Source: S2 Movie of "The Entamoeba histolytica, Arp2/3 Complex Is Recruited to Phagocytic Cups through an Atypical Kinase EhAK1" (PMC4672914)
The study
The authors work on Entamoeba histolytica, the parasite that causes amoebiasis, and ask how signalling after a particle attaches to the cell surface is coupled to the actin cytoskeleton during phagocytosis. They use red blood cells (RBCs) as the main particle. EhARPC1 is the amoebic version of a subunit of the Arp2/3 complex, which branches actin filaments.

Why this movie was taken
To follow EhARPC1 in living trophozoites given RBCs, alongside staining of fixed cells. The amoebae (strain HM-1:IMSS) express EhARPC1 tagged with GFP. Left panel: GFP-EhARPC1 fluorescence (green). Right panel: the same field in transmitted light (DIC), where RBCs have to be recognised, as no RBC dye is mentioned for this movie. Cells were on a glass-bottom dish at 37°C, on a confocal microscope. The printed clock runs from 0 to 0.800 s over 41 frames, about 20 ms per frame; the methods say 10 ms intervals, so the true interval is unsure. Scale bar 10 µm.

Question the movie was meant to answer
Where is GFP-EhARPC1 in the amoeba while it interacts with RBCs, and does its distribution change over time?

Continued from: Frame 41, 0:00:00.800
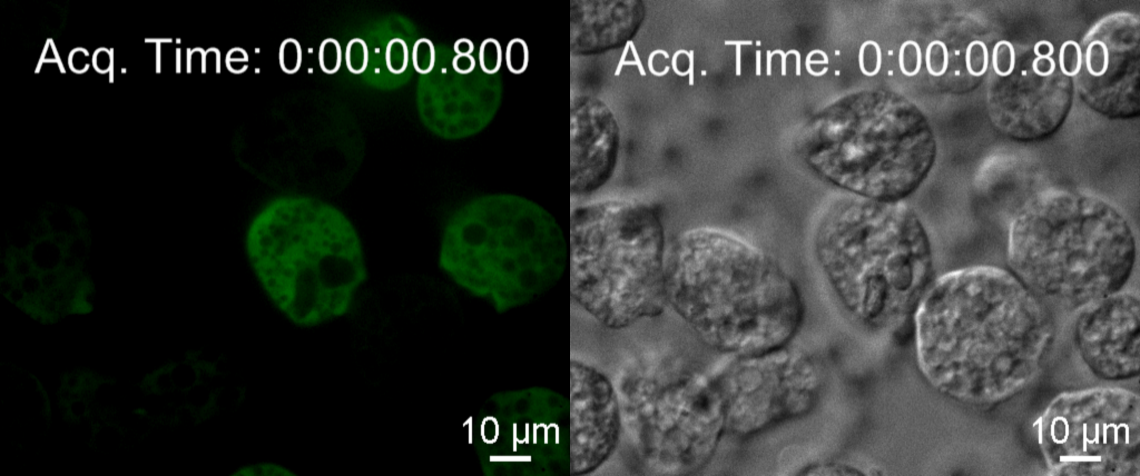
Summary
*E. histolytica* takes up prey by binding it at the surface and building an actin-rich cup around it. Arp2/3 branches actin filaments, and GFP-EhARPC1 reports where one of its subunits sits, not whether the complex is active. At 0 s the protein is mainly cytoplasmic, with a faint cortical rim in one dim amoeba. From 0.14 to 0.30 s the central amoeba forms a 14 µm channel around a granular finger beside its neighbour, with bright walls near the mouth; it appears to close by 0.38 s. Meanwhile it engages a second target at its apex, where a pocket persists from about 0.2 s and a stalk is visible by 0.3–0.38 s: probably a red cell squeezed into a bead and stalk. Bright lips rise from 0.46 s, peak at 0.62–0.64 s and meet across the mouth around 0.68 s. By 0.78–0.80 s the two prey lie in compartments that exclude EhARPC1 and lack labelled rims. From 0.68 s the dim left amoeba builds a bright protrusion without a clear red cell. The displacements are too large for the printed clock: in related work on the same amoeba a red cell cup closed about 30 s after recruitment began (PMC4192601). These times give order, not rates.

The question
The movie answers this largely, for one cell. Most GFP-EhARPC1 stays cytoplasmic, but it gathers at both cups: about 1.6 times the brightest cytoplasm of the same cell on the first channel's outer walls (0.26–0.30 s), and 1.5–1.7 times on the second cup's lips (0.56–0.64 s). It falls to about 1.25 times as the second cup closes (0.68 s) and is nearly gone by 0.72 s. The blind ends of the channels and the internal compartments are not enriched. This suggests brief gathering at the advancing rim. Vesicle exclusion alone is a poor explanation, because a vesicle-free lobe of the right amoeba is no brighter than the rest of that cell (0.70 s), but thickness is uncontrolled. The protein also gathers at edges without visible prey, so enrichment is not specific to red cell contact. The red cells are unlabelled and focus drifts.

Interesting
1. The second prey is probably squeezed into a bead and stalk: the inner bulb thickens first (0.46–0.56 s), then the outer bead shrinks as the neck widens (0.60–0.68 s). This could mean suction through a tight neck. I am moderately confident; a tether between amoebae is the main alternative. Dyed red cells plus a membrane marker, imaged in three dimensions, would test it.

2. The first granular finger lies against a weakly labelled amoeba (0.30 s) and stays granular after uptake, unlike the smooth second target. It could be a nibbled piece of that neighbour, taken through a tunnel as described for live host cells (PMC5524646), but a stretched red cell is possible, so confidence is low. Mixing amoebae carrying two different cytoplasmic labels would show any transfer.

3. In both cups EhARPC1 favours the outer walls and rim over the deep channel (0.30 and 0.62 s), which might mean that branched actin extends the lips while another force, such as myosin contraction, draws prey inward; myosin IB is already implicated in phagosome closure (PMC8616307). Confidence is low to moderate. Co-imaging EhARPC1 with actin and a free cytoplasmic fluorophore, then inhibiting Arp2/3 or myosin separately, would test it.

